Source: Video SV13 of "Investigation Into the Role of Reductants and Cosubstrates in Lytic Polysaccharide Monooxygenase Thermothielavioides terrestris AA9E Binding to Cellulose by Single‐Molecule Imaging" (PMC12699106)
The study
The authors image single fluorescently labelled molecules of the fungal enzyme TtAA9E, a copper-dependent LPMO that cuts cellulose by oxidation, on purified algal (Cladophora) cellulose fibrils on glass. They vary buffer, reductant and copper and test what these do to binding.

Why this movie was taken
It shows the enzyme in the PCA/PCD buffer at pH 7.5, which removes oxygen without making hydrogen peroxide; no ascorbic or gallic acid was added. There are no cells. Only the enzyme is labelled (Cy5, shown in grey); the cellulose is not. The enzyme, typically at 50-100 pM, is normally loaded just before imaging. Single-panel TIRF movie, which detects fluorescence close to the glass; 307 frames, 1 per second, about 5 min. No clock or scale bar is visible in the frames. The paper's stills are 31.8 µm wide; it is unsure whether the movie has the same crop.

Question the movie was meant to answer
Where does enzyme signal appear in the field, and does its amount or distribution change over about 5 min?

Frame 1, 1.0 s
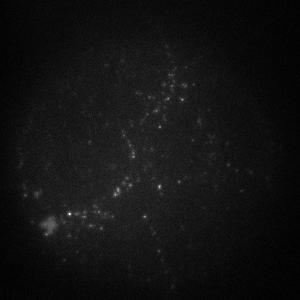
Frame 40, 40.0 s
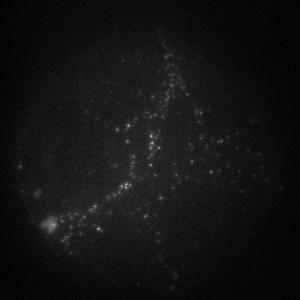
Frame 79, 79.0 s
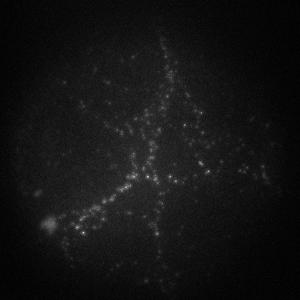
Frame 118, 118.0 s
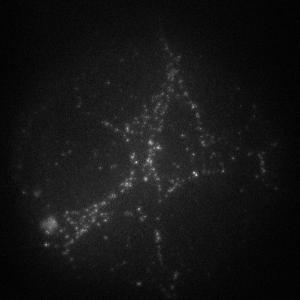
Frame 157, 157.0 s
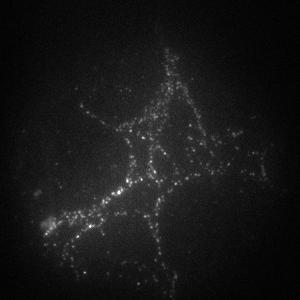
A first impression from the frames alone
Coverage builds over minutes and speeds up midway although individual spots turn over in seconds. The earlier notes put network signal at about 1.6-fold by 79 s, 2.6-fold by 157 s, 4.6-fold by 235 s and 5.8-fold by 307 s. The sheets agree, going from sparse spots to nearly continuous lines. A single fast-exchanging population at constant enzyme supply should level off within tens of seconds and should not accelerate between about 157 and 235 s. Inference: a slow variable changes during the movie. Candidates are delivery of enzyme from solution, slow reduction of copper by PCA giving tighter binding, longer-lived Cy5 as oxygen falls, or a growing long-lived bound class. With no ascorbic or gallic acid added, slow priming by the scavenger itself would matter for interpreting this buffer as a no-reductant condition.

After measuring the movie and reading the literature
Enzyme build-up accelerates as spots last longer
In one five-minute movie a cellulose-cutting enzyme builds up on fibres ever faster and its glowing spots come to last about twice as long, but the movie cannot tell whether that means tighter binding or a dye that survives longer as oxygen is used up.

What decides the cause could not be tested: there is no immobilised-dye, pre-equilibrated or copper-free control in this buffer, and the strong effect is in 1 of 6 movies opened.

In SV13 the TtAA9E signal on cellulose rises 6.5-fold without levelling off, and its slope about doubles near 145 s (0.107 to 0.235 per s). The camera corner, drift and saturation are unremarkable. Focus wanders and is reset several times, once close to the kink, but a wider mask gives the same kink. The observation stands, though the slope steps rather than rising smoothly.

Part of the reason is visible. The exchange measure falls from 0.43-0.46 in the first 50 s to 0.22-0.29 in 9 of 9 windows after 140 s, the level of SV11 in the same buffer and field. Single arrivals at matched brightness last 3.6 s at first (n=256) and 8-9 s after 180 s (n=74 in two windows), with unchanged spot brightness. Simulated crowding with fixed dwell does not do this. In SV9 and SV11 spot lifetime does not change. Arrivals probably also rise, 1.5-2.2-fold, but by a proxy that assumes constant brightness. After 138 s the signal outgrows this proxy, so a growing long-lived class remains possible.

So the first reader was right that a slow variable changes; which of its candidates it is stays open. Enzyme and scavenger are typically loaded just before imaging, and Cy5 without scavenging fades in 5.5-18 s, so residual oxygen could shorten early spots by itself. Against that, glass landings rose only about 1.2-fold and glass spots lengthened by one detector but not another. A slow change in the enzyme is not excluded, but PCA priming is not favoured, because ascorbate in this buffer nearly abolishes binding.

Slow build-up is not peculiar to PCA: SV9 and SV1, both GODCAT, build up modestly. SV11 is near steady and SV12 flat.

The paper reports the build-up as weak Cu(II) binding, shows stills without a curve, draws no time-dependent step in its scheme, and pools residence times across buffers. Slow equilibration of oxidised LPMO in bulk is known. Left as new is apparent dwell changing within one movie. It is mainly a caution: in this movie, spot duration in the first two to three minutes should not be read as a fixed residence time.

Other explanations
1. Slow change of the enzyme's copper or co-substrate state, raising landing and residence: about 22%. For: lengthening clear on network, inconsistent on glass; PCA can reduce TtAA9E in air. Against: ascorbate in this buffer nearly abolishes binding, so reduction without co-substrate should lower binding; no test in this buffer.
2. Intrinsically slow adsorption by Cu(II) enzyme, the authors' reading: about 15%. For: oxidised LPMO took about 40 min to equilibrate in PMC5798298. Against: with 14 s and 60 s residence and constant arrivals, binding should level off in a few minutes, and slow association alone does not lengthen spots.
3. Growing long-lived bound class: about 15%. For: after 138 s D1 rises about 1.6x while signal rises about 2.1x, and pattern correlation at 60 s lag rises 0.29 to 0.38-0.42 (not density-corrected). Against: D2/D18 stays roughly flat after 140 s; short-lag turnover also changes.
4. Focus, gain, display or glare artefact: about 3%. Corner flat; spots per frame rise 128 to 261. Background rises 22 to 29 at all distances from fibres, so glare and free enzyme cannot be separated.

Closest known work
PMC5798298 (passages read) is nearest: oxidised NcLPMO9C needs about 40 min to reach binding equilibrium on PASC, reduced within 5 min. Same slow approach; differs in bulk assay, micromolar CBM-bearing enzyme, no split of arrival from dwell. What is left as new: apparent dwell changing during the approach, in one movie.
PMC12699106 (opened): same movie; build-up reported, not acceleration or changing dwell.
PMC10824242 (passages read): Cy5-Cel7A binding rate steady over 120 min; residence must be corrected for bleaching (110 s).
PMC6969433 (passages read): Cy5-Cel7A; long residences limited by Cy5 bleaching; drift after loading not treated in the passages read.
PMC5638905 (not opened; search result only). Aitken et al. 2008 on PCA/PCD could not be opened, so its depletion time was not checked.

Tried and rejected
Brightness: arrival step up 20% unmatched, flat when matched. Crowding: the first simulation was too sparse (1-5 grey levels against 12-60), so it was rerun at realistic density; fixed dwell still gives no lengthening. Neither simulation matches absolute values (real early D2/D18 is 0.42, simulated 0.22-0.26). Focus: blurring moves the early D2/D25 only 0.387 to 0.355, and focus-matched windows still differ. A first structure function without noise correction and pixels chosen by window mean were replaced by a fixed mask; in a check, SV9 also shows a smaller early fall (0.158 to 0.114) at low density, but not with the fixed mask. Matched late arrivals are few (n=29-66) and come from different, sparser places. Glass as a dye control: inconclusive. Glass arrival rate rises little and is flat or lower after 220 s. Raw and isolated arrival counts disagree because of crowding and were not used as rates. SV11 directly following SV13: undecided (0.43 vs 0.40).

